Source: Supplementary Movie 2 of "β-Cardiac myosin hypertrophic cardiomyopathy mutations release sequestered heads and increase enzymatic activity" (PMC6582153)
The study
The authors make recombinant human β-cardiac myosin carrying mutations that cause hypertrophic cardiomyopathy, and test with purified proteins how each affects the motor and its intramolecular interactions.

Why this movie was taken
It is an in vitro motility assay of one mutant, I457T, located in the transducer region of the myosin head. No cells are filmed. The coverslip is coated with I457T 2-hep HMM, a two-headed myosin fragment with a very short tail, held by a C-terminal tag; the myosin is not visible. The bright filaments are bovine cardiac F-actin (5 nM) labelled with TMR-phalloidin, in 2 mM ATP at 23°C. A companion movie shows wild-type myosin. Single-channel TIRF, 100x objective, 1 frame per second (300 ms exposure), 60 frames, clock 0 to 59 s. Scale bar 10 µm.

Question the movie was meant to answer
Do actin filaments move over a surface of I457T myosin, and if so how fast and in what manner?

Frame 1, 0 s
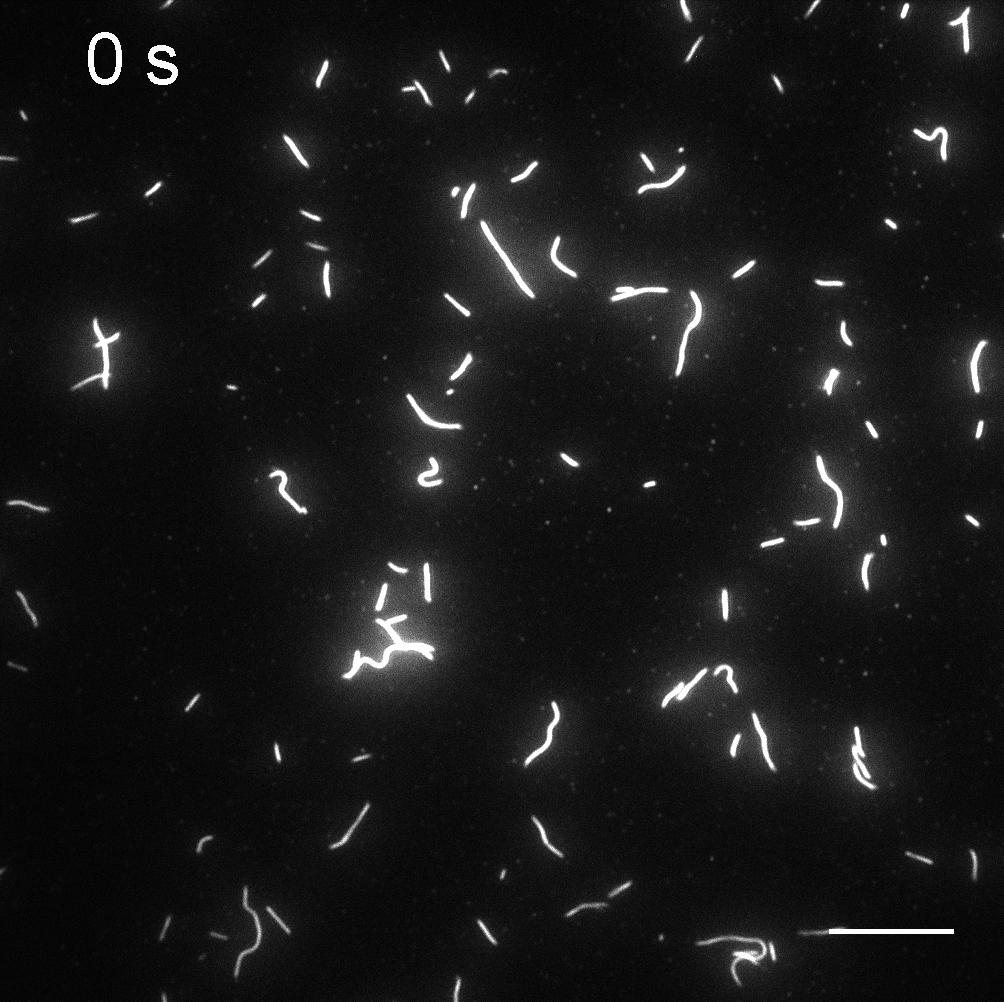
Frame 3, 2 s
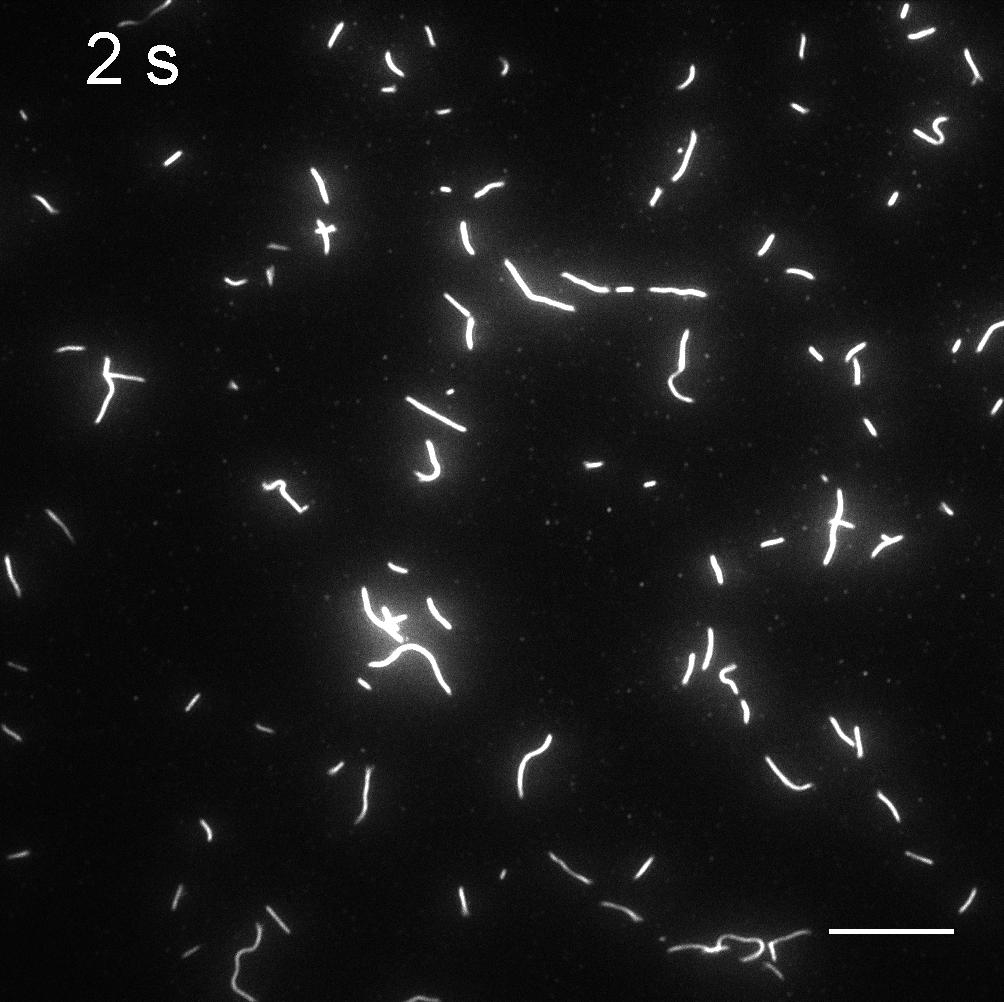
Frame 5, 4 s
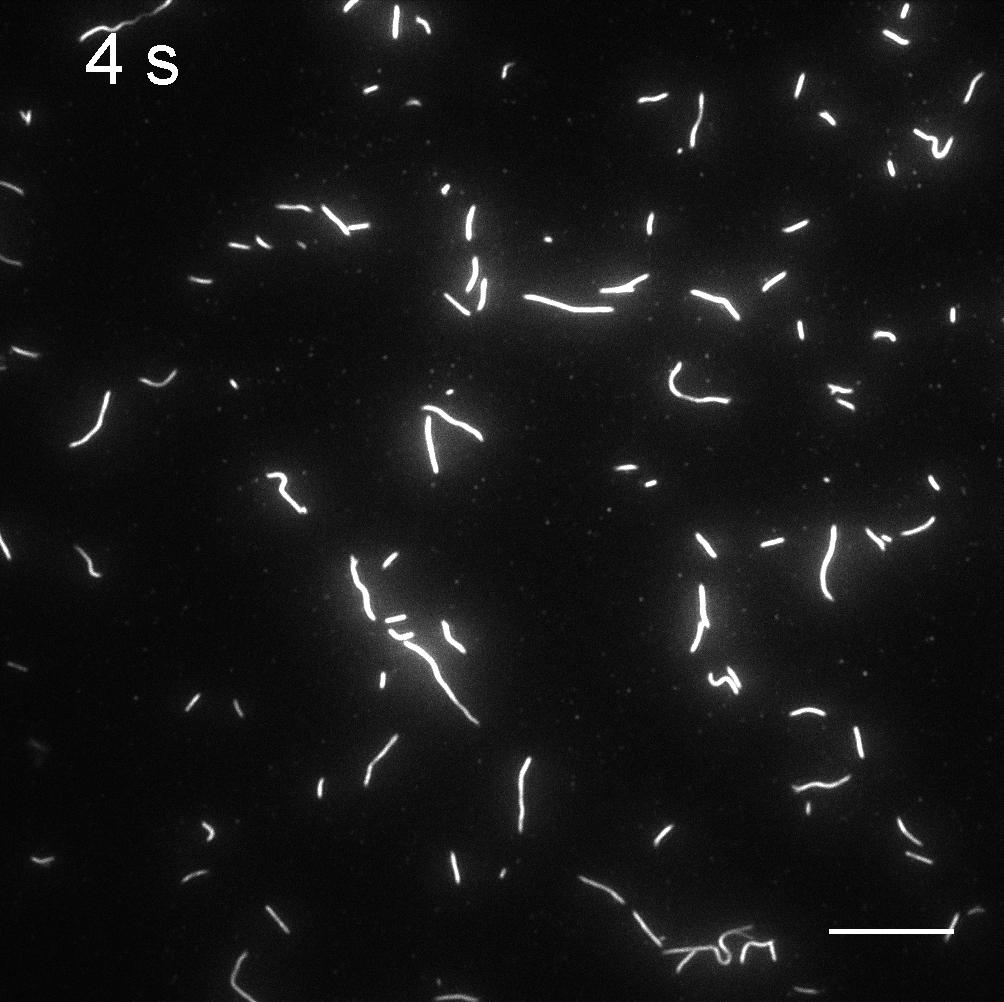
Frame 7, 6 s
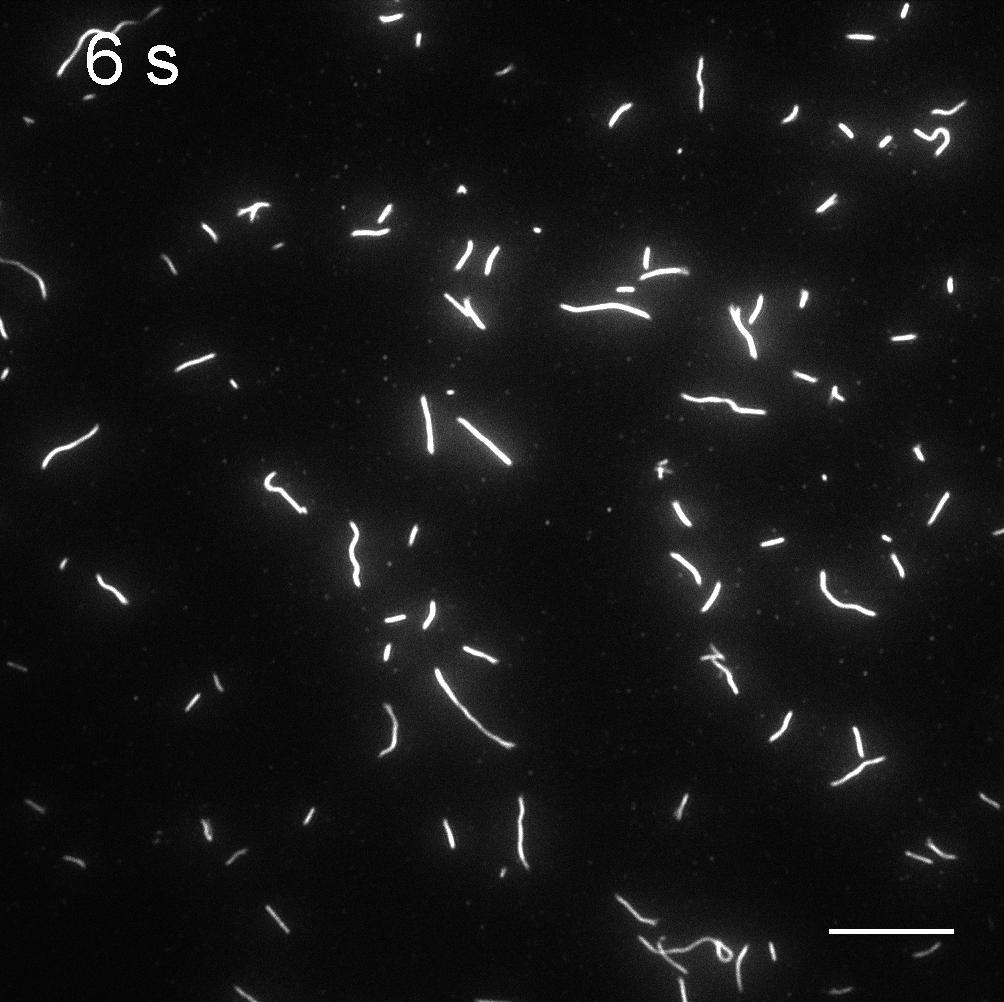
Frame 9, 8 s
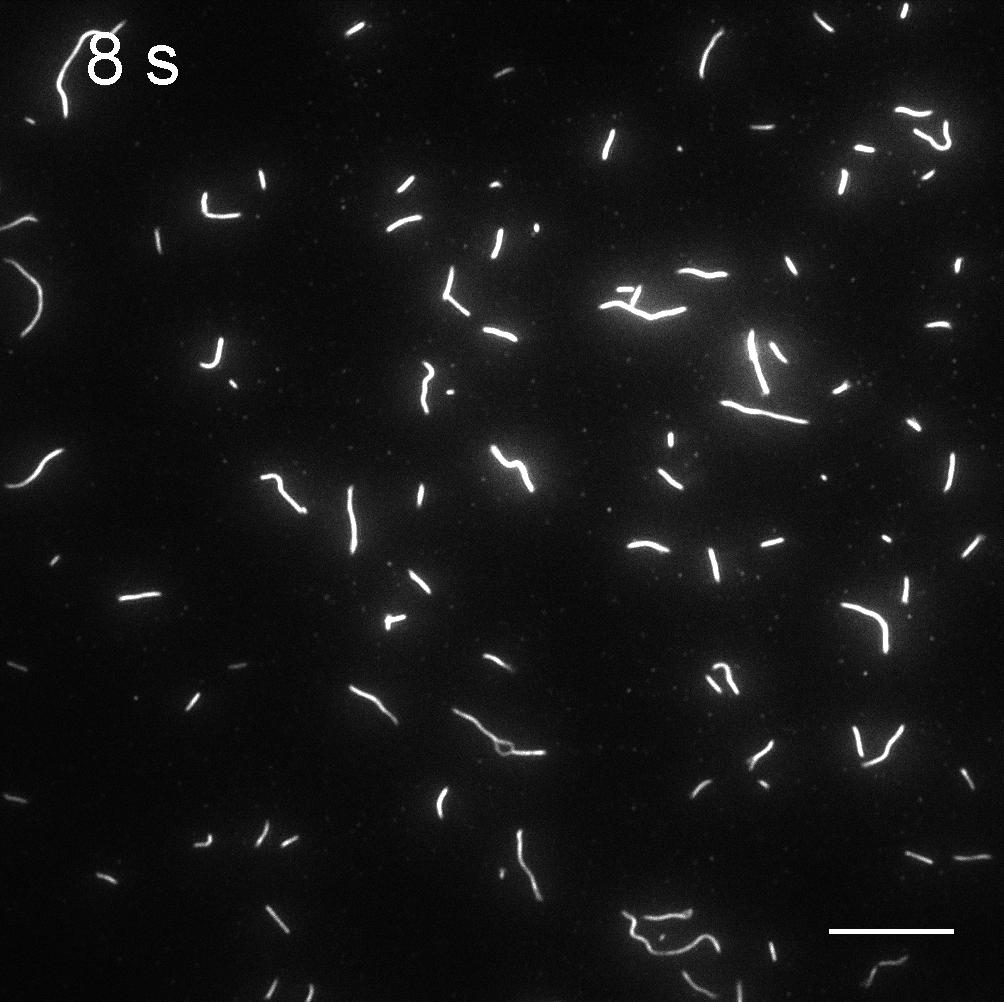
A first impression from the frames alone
I457T heads slide actin about 2.6 times faster than wild type, and the speed holds for the full minute. Seen: tracked directional filaments have a median near 1.36 µm/s, against 0.52 µm/s in the companion wild-type movie measured the same way, with no decline from 2 to 59 s. Known: unloaded velocity scales roughly with stroke size divided by strongly bound time. Inference: a transducer mutation may speed ADP release, lengthen the stroke, or both. A gain this large suggests the transducer normally limits the cycle. One movie per protein cannot exclude effects of preparation or surface density.

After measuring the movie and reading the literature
Mutant heart myosin slides actin faster
In this movie actin filaments glide about two and a half times faster over I457T mutant heart myosin than over normal myosin in the companion movie, with no slowing detected over a minute, and the source paper already reports and plots the speed gain.

What the movie cannot test comes first. It is one movie of one mutant against one of wild type; surface density, ADP release, stroke size and attachment time were not measured in it.

What is seen is clear. Of 278 I457T tracks longer than 0.8 µm, 217 moved directionally, 31 moved without passing that filter and 30 were slow or stuck. Of the 217, 205 were faster than the fastest of 214 directional wild-type tracks. Medians are 1.37 and 0.54 µm/s, ratio 2.54. Dropping the directional filter changes them little, to 1.35 and 0.54. Duration weighting gives a ratio of 2.44. No slowing was detected: the I457T slope is +0.06 µm/s per minute (-0.11 to +0.21), so a small decline is not excluded. The first reader's numbers stand.

Artefacts do not explain it. The scale bars match and no frames repeat. Thinning the wild-type movie to imitate large steps leaves its speed unchanged, although I457T itself reads 6% lower when thinned. Stuck filaments barely drift.

The likeliest cause is an intrinsically faster motor. The paper's seven points per protein do not overlap, solution ATPase kcat rises from 2.4 to 4.2 per second, and channels were in general prepared in parallel. Some results go the other way. Loading concentration ranged from 50 to 300 nM. Wild-type filaments above 4 µm are 16% slower, a hint of drag, too small to produce the gap. Pinned time is slightly higher in I457T, 14% against 10%.

The mechanism is inference. A shorter attachment, perhaps from faster ADP release, fits better than a 2.5-fold longer stroke. That the transducer normally limits the cycle does not follow: another HCM mutant, M493I, doubles Vmax while gliding 70% slower.

The source paper already reports this: 1700 versus 700 nm/s in the text, citing these two movies, and about 1550 versus 680 in Figure 7f. It uses the top 5% of velocities; my fastest-5% means, 1.63 and 0.73, agree. A review table repeats it, and residue-467 mutants show a similar gain. Only the within-minute steadiness is extra, and it is routine.

A possible new lead, slower short I457T filaments, weakened on checking: wild type shows a similar drop at a shorter cut and in smooth tracks. The observation is real and already published, so interest is low.

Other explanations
1) Surface density or preparation difference (about 7%). For: loading ranged over 50-300 nM and is not given per movie; one movie per protein. Against: seven non-overlapping points per protein, raised solution kcat. My earlier argument that WT speed does not depend on length is withdrawn: WT >4 µm is slower and WT <1 µm is also slower. 2) Dead heads or pinning drag on WT (about 3% as the main cause). For: slower long WT filaments. Against: the effect is only 16%, pinned time is lower in WT (10% vs 14%), and smooth WT tracks still have a median of only 0.57 against 1.41 for I457T. 3) Tracking, scale, frame-rate or drift artefact (<2%). Against: thinning control, equal bars, small drift. 4) A longer stroke as a substantial contributor to the intrinsic gain (about 15%): untested, not excluded.

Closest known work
Nearest: PMC6582153 (opened, the source): same mutant, construct, assay and speed gain. Left as new: only the explicit check that speed does not decline within the minute, which is routine. PMC9792136 (opened): review erratum table, I457T velocity up and ATPase up, citing the source. PMC13696803 (passages opened): I467V and I467T S1 raise gliding >2-fold (1.38 to about 3.2 µm/s) with unchanged maximal ATPase; simulations suggest weaker ADP interactions; different residue and construct. PMC12772213 (passages opened): M493I glides 70% slower with fivefold slower ADP release, normal stroke and twofold Vmax; opposite direction, with the mechanism measured. PMC7895523 (search abstract only, not opened): R712L, reduced stroke and inhibited gliding.

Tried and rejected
Artefacts rejected: tracker bias with larger steps (WT thinned 2x, 3x), linking radius, scale mismatch, drift, duplicated frames, spatial heterogeneity (quadrants 1.34-1.40 and 0.50-0.55), slowing with time, and the directional filter creating the gap. Dropped from my first version: 'nearly all unpinned filaments glide head-first' (217 of 248 moving I457T tracks pass as directional, and polarity was not measured); WT speed being length-independent; the short-filament effect as a mutant-specific lead. Searches found no measurement of I457T ADP release or step size, which does not prove none exists.

